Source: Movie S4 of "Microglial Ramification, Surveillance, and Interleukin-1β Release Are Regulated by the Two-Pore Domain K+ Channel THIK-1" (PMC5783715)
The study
The authors use patch clamping and two-photon imaging of microglia, mainly in acute hippocampal slices from rats and mice, to test how the ATP/ADP receptor P2Y12 and the potassium channel THIK-1 relate to process movement. Surveillance here means the continual extension and retraction of microglial processes without applied ATP or deliberate damage.

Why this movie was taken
It is part of the drug tests on surveillance. Slices are from postnatal day 12 rats. Red is isolectin B4-Alexa 594, which labels microglia and also blood vessels. Left panel: PSB-0739 (2 µM), a P2Y12 blocker. Right panel: tetrapentylammonium (TPA, 50 µM), used to block THIK-1. Both start without a drug label; labels above the panels show when each drug is present. Tetrodotoxin was included in potassium channel blocker experiments to prevent changes in neuronal firing. For surveillance imaging, stacks with 2 µm steps were taken every 60 s and shown as maximum projections; the printed clock runs from 00:00 to 00:39 (40 frames, so about 1 min per frame). Scale bar 10 µm.

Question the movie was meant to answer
Does either drug change the shape of the microglia or the movement of their processes, compared with before the drug?

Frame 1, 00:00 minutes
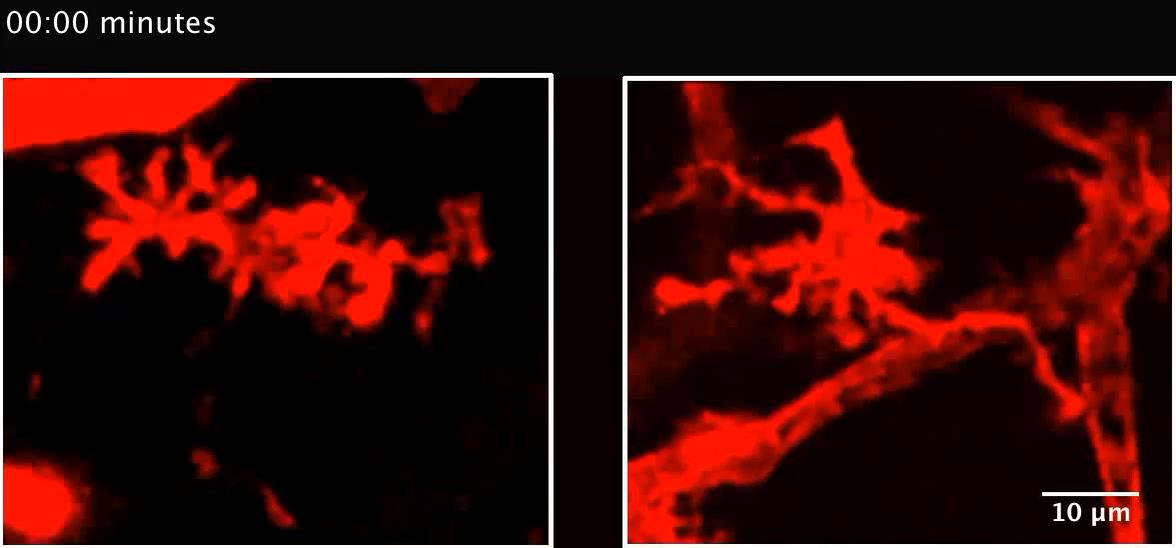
These are hippocampal microglia in a slice from a young rat, resting among capillaries and unlabelled neurons and neurites that fill the dark spaces. Isolectin B4 binds sugars on the surfaces of both microglia and vessel walls, so shape has to tell them apart. Microglia normally survey the tissue by building and dismantling actin-rich processes over minutes. From other work, P2Y12 is a Gi-coupled receptor that steers processes toward ATP/ADP released by injury, whereas THIK-1 is a potassium channel that is tonically open and holds the membrane potential negative. Blocking each separately tests whether surveillance needs nucleotide sensing through P2Y12, potassium efflux and the voltage it sets, or both.

No drug label is present yet, so both cells are at baseline. The PSB-0739 cell carries a spread of short, thick branches, several with blunt or swollen ends, and a denser, looped region that may be overlapping branches or a second cell, since projection flattens depth. The TPA cell has a compact body, several branches, and one long process that appears to follow a capillary before ending in a swelling near another vessel. Both are ramified rather than rounded up, but a single frame cannot show whether their processes are moving.

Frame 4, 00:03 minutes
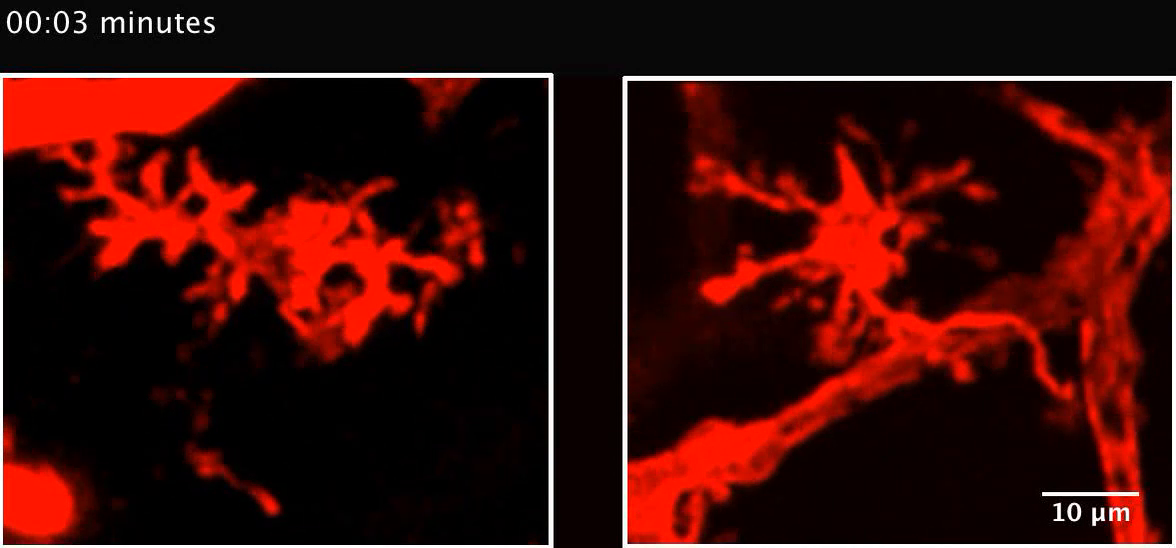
Both microglia are surveying before any drug, building some processes while dismantling others. In the TPA cell, the upper process loses its side arm and then shortens, and the bulb-tipped process opposite the long perivascular one pulls back by about 4 µm, mostly in the last minute. Meanwhile, a low bump on the cell's shoulder becomes a branched process reaching roughly 8–10 µm into the space between capillaries, and finer branches appear below the body. The soma and the long process beside the capillary largely persist, so remodelling is local rather than migration of the whole cell.

The PSB-0739 cell changes more modestly: by 00:01 a process closes the last micrometre to the large vessel and then stays against its wall, at least in projection, while thin twigs sprout from the dense region.

Growth of several micrometres per minute fits actin polymerisation at advancing tips, with disassembly and probably actomyosin contraction in retracting ones. Because neighbouring processes move in opposite directions, a single strong attractant is unlikely. This is the baseline for judging each drug.

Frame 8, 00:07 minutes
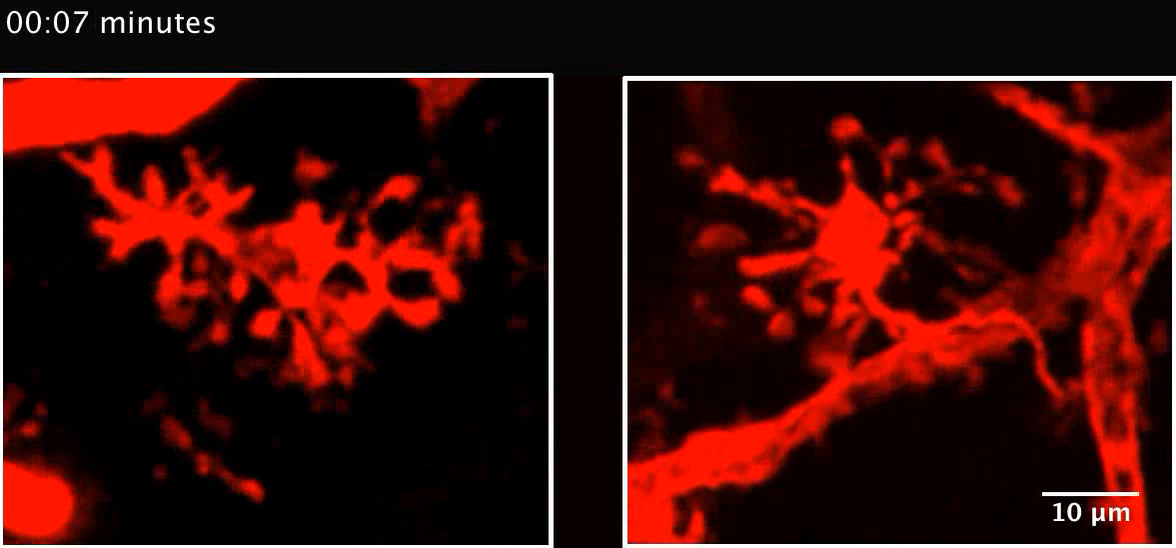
Both microglia are still surveying without drug, and the PSB-0739 cell is now remodelling about as vigorously as its neighbour. Its dense region opens into separate processes: several with swollen ends push a few micrometres away from the large vessel into neuropil that was almost empty at 00:00. The process touching the vessel holds its place. On the far side, two branches lengthen and curve until they enclose a patch of unlabelled neuropil, although projection cannot show whether they touch. This favours overlapping branches for part of the dense region but does not exclude a second cell.

The TPA cell shows a probe changing form. A bulb appears between soma and capillary by 00:05, shifts toward the vessel by 00:06, and by 00:07 has given way to a slender process that leaves the soma's shoulder and bends toward the vessel. The upper process thins behind a terminal bulb, while the opposite bulb-tipped process shortens further and loses its bulb. The perivascular process persists.

Bulbs that look detached probably remain joined by thin or dim necks, and material held in one may be drawn out into a thinner branch. Local actin assembly and disassembly would explain such rapid turnover, so a drug effect must exceed this baseline variation.

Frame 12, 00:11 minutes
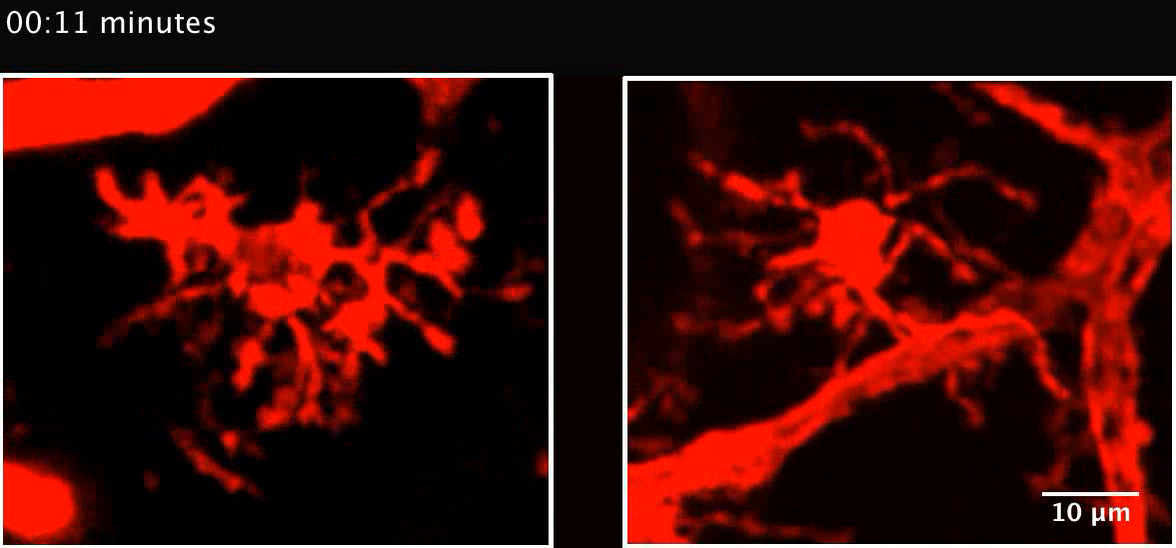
Both microglia keep surveying without drug, and many of their bulb-tipped branches become longer and thinner. The PSB-0739 cell lets go of the large vessel: the process that had rested against its wall detaches after 00:07 and lies about 2–3 µm away by 00:11. On the far side, the two branches around the patch of neuropil part, so their meeting was transient contact or overlap, not stable fusion. Processes below the dense region push farther out by 00:09 and then rearrange, sampling new tissue.

In the TPA cell, the straight stalk of the upper process fades to a thread by 00:08 and is barely visible by 00:10, while a thin arc from the soma's shoulder reaches the same area. A nearby bulb that looked isolated lies along a nearly continuous process by 00:11, supporting hidden necks. The bent process holds its position. The opposite process that once carried a bulb is now a stump, and slender processes extend beside it. A twig also appears across the capillary, though its parent cell is unclear.

Actin-driven growth at tips probably draws these branches out while others are dismantled. Because shape changes this much at baseline, slimmer processes alone would not show a drug effect.

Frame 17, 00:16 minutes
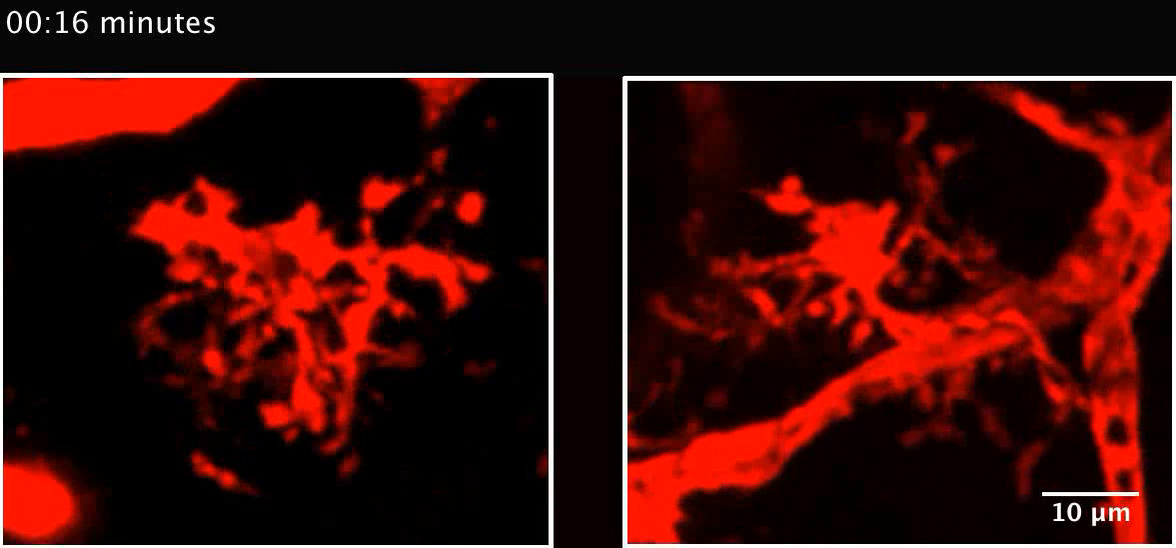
Both microglia are still surveying without drug, and this interval shows retraction especially clearly. In the PSB-0739 cell, a slender process pointing at the small vessel thickens into a swelling that lies closer to its base by 00:16. On the opposite side, the cell keeps withdrawing from the large vessel, its nearest edge moving from about 3 µm to nearly 8 µm away. Cytoplasm and membrane probably collect in the swelling as the process withdraws, so a blunt end need not mark a growing tip. The two branches around the neuropil patch meet again in projection at 00:15, but a minute later the lower one is mostly a stub. Meanwhile, processes below the soma lengthen and regroup.

In the TPA cell, a second process with a swollen tip, beside the one already reduced to a stump, draws toward the soma. Slender processes on that side come and go within minutes, and the long arcs from the shoulder give way to short, fine branches pointing in new directions. More twigs appear across the capillary, their parent still uncertain. The perivascular process and the bent one persist, so baseline turnover spares some branches while others last only minutes.

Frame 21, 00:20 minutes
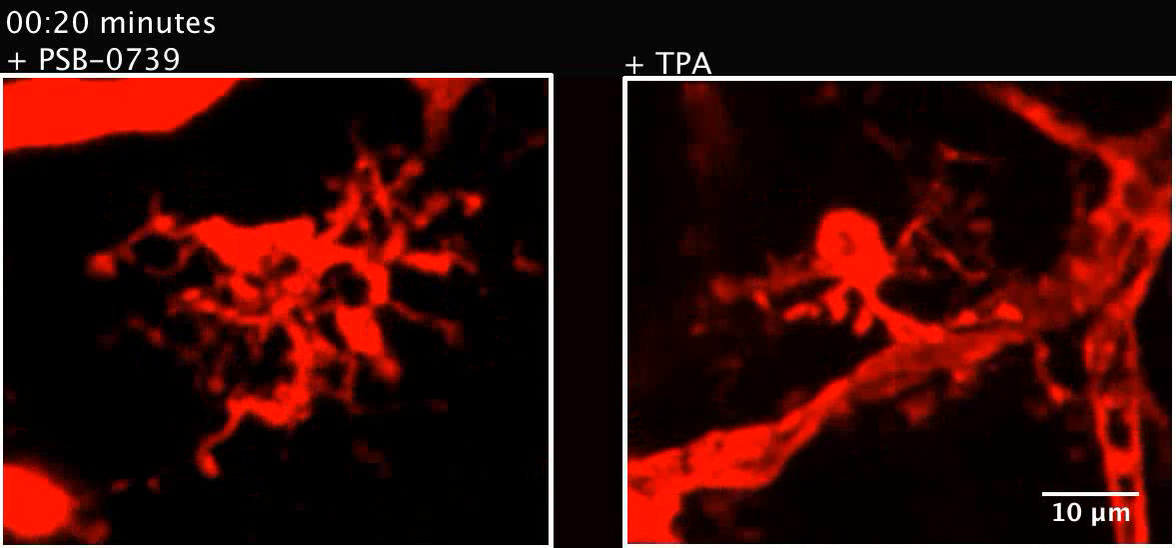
Under P2Y12 block the PSB-0739 cell stays richly branched, while the microglia in TPA now carry fewer and shorter processes around a rounded soma. Until 00:19 both cells were still surveying drug-free. The PSB-0739 cell turned a bulb near the small vessel into a forked branch, and the TPA cell drew its swollen-tipped process almost completely into the soma, so part of its rounding began before the drug.

At 00:20 the labels appear and both arbors change by about twice as much or more as in a usual minute. The printed clock advances one minute, but recording was probably paused for drug wash-in, so this step gives no speed. The PSB-0739 cell has new long, fine branches. The TPA cell covers roughly 20–30% less area; its short processes below the soma, the bent process and the perivascular one persist, but twigs across the capillary are sparse. The nearby capillary is also about a quarter dimmer, which could hide some.

THIK-1 block should depolarise the microglia, which may suppress process maintenance, although in other work brief optogenetic depolarisation barely altered shape or baseline motility (PMC7798195). One frame shows shape under each drug, not yet motility.

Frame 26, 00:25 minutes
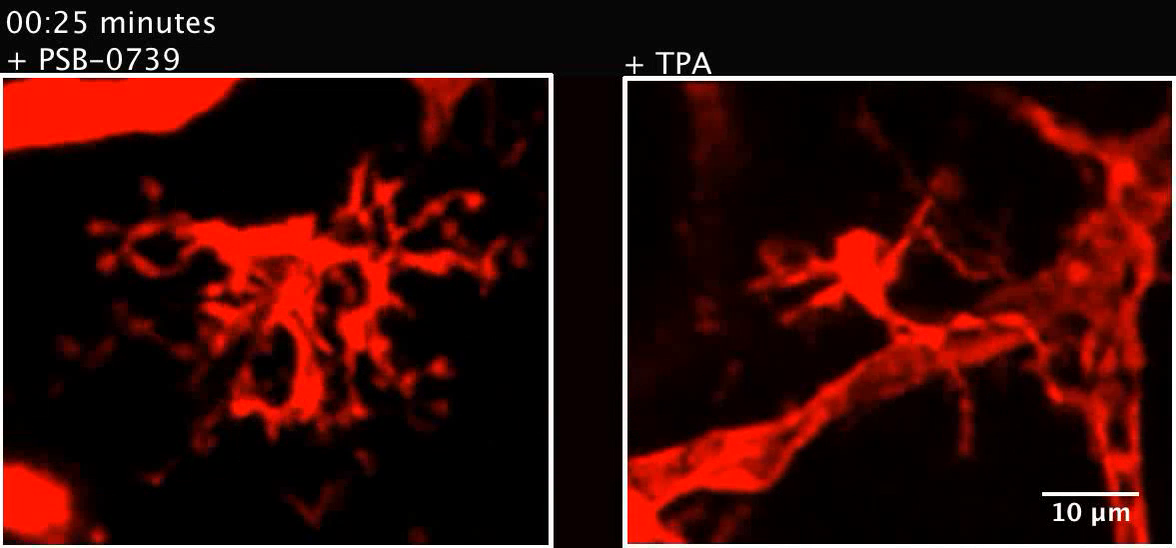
Surveillance continues under P2Y12 block: the PSB-0739 cell remodels its arbor about as actively as before the drug. Its longest lower process withdraws by 00:23, leaving a bulb that then vanishes. The swelling beside the looped branch slims while bulb-tipped branches spread just beyond it, and a process on the far side lengthens by a few micrometres. Actin turnover therefore does not appear to need P2Y12 signalling here, though the movie cannot confirm complete block.

The TPA cell keeps a sparser arbor but is not frozen: for its reduced size it still remodels about as fast as before. Short processes opposite the capillary lengthen and separate, and a twig on the soma comes and goes within about two minutes. The bent shoulder process holds its position; by 00:24 faint strands beyond its bend resolve into a straight outer segment, together some 9 µm from the soma. A twig across the capillary also becomes clearer, its parent uncertain. The soma loses its round shape as its bulk begins to slide 1–2 µm into the base of the perivascular process. THIK-1 block probably limits branch number or maintenance more than it stops tip growth, unless block is incomplete.

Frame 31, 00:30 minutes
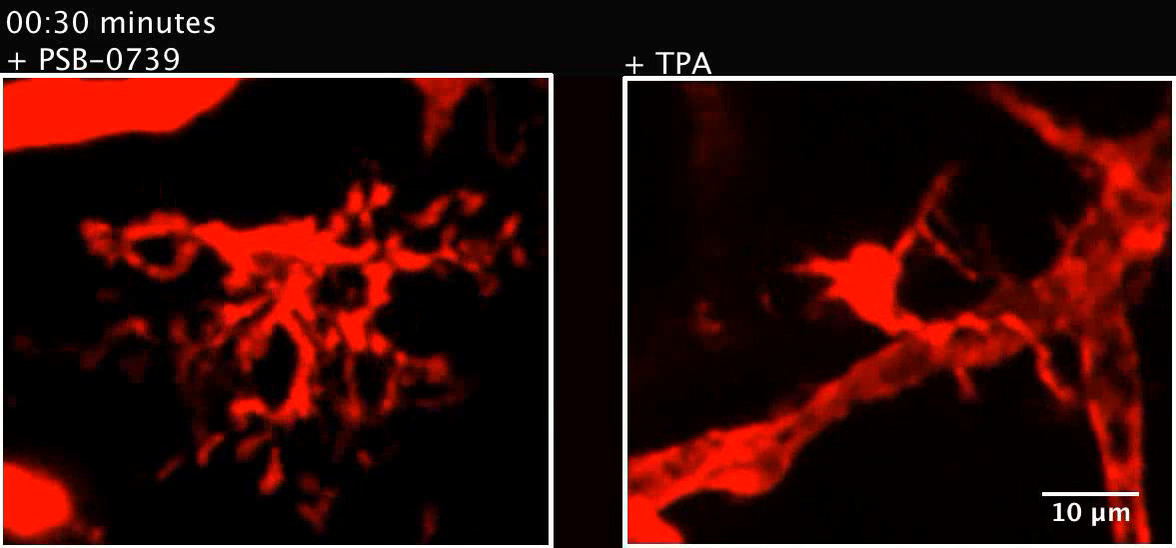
Under P2Y12 block the microglia still survey vigorously, whereas the cell in TPA now loses more processes than it builds. In the PSB-0739 cell, a bulb about 3-4 µm wide appears beside the looped branch at 00:26, merges with neighbouring processes, then breaks up into several fine branches by 00:28-00:30. Cytoplasm and membrane probably pool there before local actin assembly draws them out again. Below, short bulb-ended processes reach into tissue that was mostly empty at 00:25, so extension persists without P2Y12 signalling, assuming the block is effective.

In the TPA cell, the soma's bulk keeps sliding and re-rounds about 4 µm nearer the capillary than at 00:20, while the capillary stays put. The cluster of processes opposite the capillary changes shape until 00:27, then withdraws to a pointed stub half its former reach or less. The twig across the capillary collapses within a minute, leaving a short stub, and the soft tufts beyond the shoulder process fade by 00:28-00:29, while that process and its bent arm persist. My suggestion that TPA spares tip growth now looks weaker: probes still form, but few replace those lost. THIK-1 block may shift this balance, though TPA can block other potassium channels.

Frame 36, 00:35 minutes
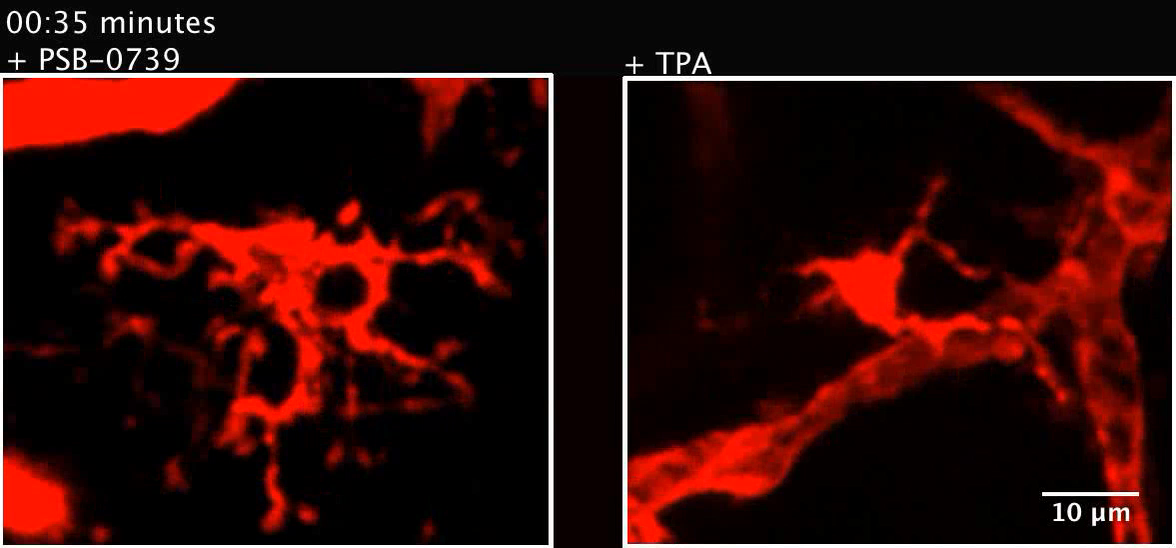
Surveillance stays vigorous under P2Y12 block, while the microglia in TPA settles into a sparse, slowly changing arbor. In the PSB-0739 cell, scattered bulbs below the looped branch resolve by 00:32-00:33 into a continuous stalk, which thins and carries its tip about 3 µm farther out by 00:35. This again supports hidden necks joining apparently isolated bulbs. A second process becomes a continuous arm over 10 µm long, while a club-ended probe beside it fades within about two minutes and the twigs nearest the large vessel collapse to a bulb. Extension, thinning and retraction therefore all continue, probably through actin turnover that does not need P2Y12 signalling.

In the TPA cell, the stub opposite the capillary splits into short prongs but gains little reach. The soma stops shifting, the shoulder and perivascular processes persist, and a small twig by the capillary disappears by 00:31. Net loss has levelled off, but the area remodelled each minute is only about a quarter of the drug-free value. The nearby capillary has roughly halved in brightness, so hidden fine tips may explain part of this, not all. THIK-1 block could underlie the slowing, although TPA is not selective for THIK-1.

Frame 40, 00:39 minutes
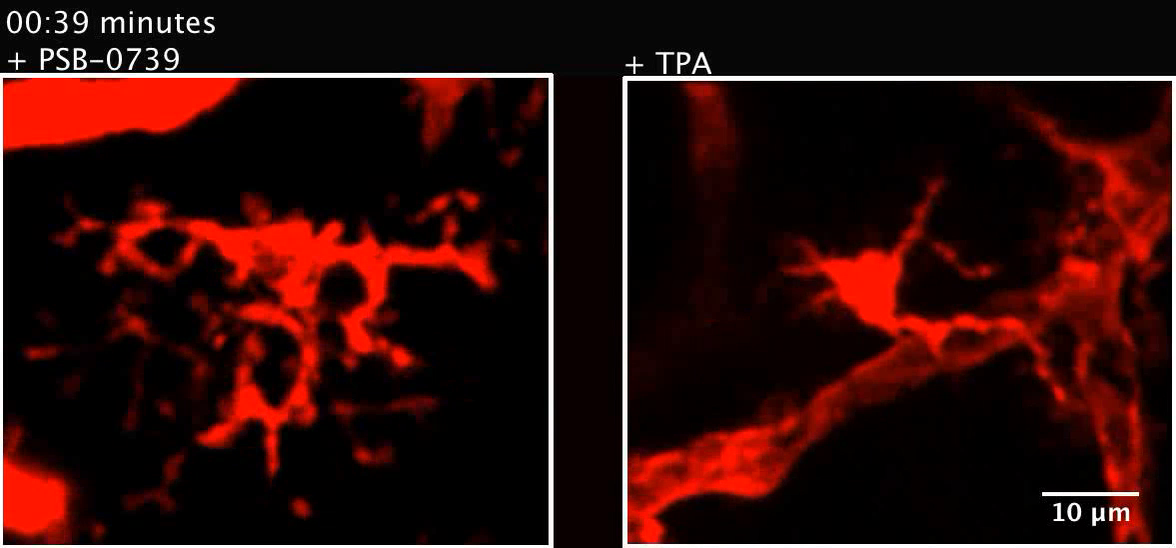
Under P2Y12 block the microglia keeps exchanging processes to the end, while the one in TPA stays sparse and only fidgets at its tips. In the PSB-0739 cell, the lower stalk withdraws about 4-5 µm, and the long arm beyond the ring-like branch pulls back roughly 6-7 µm, thinning at its tip before ending as a bulb. Meanwhile, a swelling beside the stalk, prominent at 00:36, becomes an outward-pointing branch by 00:38-00:39, and a new process arches over the neighbouring loop. Actin assembly and disassembly are probably still controlled branch by branch.

In the TPA cell, the prongs opposite the capillary separate and gain a micrometre or so, while the shoulder and perivascular processes persist. Twigs near the vessel junction are uncertain because the focus may have drifted.

Together, these cells suggest that surveillance needs little P2Y12 signalling but is limited by TPA, plausibly through THIK-1 block and depolarisation. One cell per drug, differing baselines and TPA's poor selectivity keep this from being proof.

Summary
Hippocampal microglia survey tissue by building and dismantling branches individually, probably through actin turnover, while the soma and a few processes persist. From 00:00 to 00:19, without drug, both cells replaced many branches within minutes. The PSB-0739 cell touched the large vessel until 00:07, then withdrew about 8 µm from it while spreading branches into neuropil on its other side. The TPA cell was already drawing in a process just before its drug label appeared.

At 00:20, probably after a pause for wash-in, both arbors looked abruptly different. Under PSB-0739 the cell had long, fine branches and kept remodelling to 00:39 at its drug-free rate. In TPA the cell had a rounded soma and a smaller arbor. It still made short probes until about 00:25, shifted its soma toward the capillary, lost most of the cluster opposite by 00:30, then mainly moved short tips. THIK-1 sets the microglial resting potential near −40 mV (PMC8545484), but this movie does not measure voltage.

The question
Partly. In TPA the arbor became sparser and the area remodelled each minute fell to about a quarter of baseline after 00:30: compare 00:07 with 00:20, 00:30 and 00:39. Dimming near the cell may explain some of this fall. Under PSB-0739 shape changed, but remodelling hardly slowed. Surveillance therefore seems not to need P2Y12 signalling, which agrees with normal basal motility in P2Y12-knockout mice (PMC4786684). A companion movie supports effective block: processes failed to converge on a target in PSB-0739 but did converge in TPA, so TPA does not abolish extension.

The movie cannot assign TPA's effect to THIK-1, because TPA also blocks voltage-gated potassium channels (PMC8545484). Another companion movie shows roughly halved surveillance in a THIK-1-knockout cell, which supports the channel's involvement. Depolarisation may not be the link: brief optogenetic depolarisation barely changed baseline motility (PMC7798195). There is one field per drug, no washout and an apparent gap at drug onset.

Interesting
1. Two processes of the TPA cell outlast their neighbours: the perivascular one, and a bent one that forms by 00:07 and holds its position to 00:39, through drug and soma movement. Vessel contact may stabilise the first, but the PSB-0739 cell abandoned its vessel contact, so contact alone is not enough. I am sure of the persistence, not the cause. Microtubule labelling, integrin block or laser cutting would test it.

2. In TPA the cell body moves roughly 4 µm toward the capillary between 00:20 and 00:30, while the vessel stays put. Much of the shift precedes the collapse of the opposing processes after 00:27, so loss of their pull is unlikely to have started it. Cytoplasm may flow into the anchored process, or that process may contract. Confidence is moderate for the shift, low for the cause. Tracking the nucleus in 3D and inhibiting myosin would help.

3. The PSB-0739 cell moves its territory before any drug: branches below its soma cover about ten times more area by 00:11 than at 00:00, then change little under P2Y12 block. The drug is therefore not the cause. It may be drift of the surveyed territory, linked to the withdrawal from the vessel, or partly a focus shift. I am confident of the timing only. Longer drug-free recordings with covered volume measured would distinguish these.

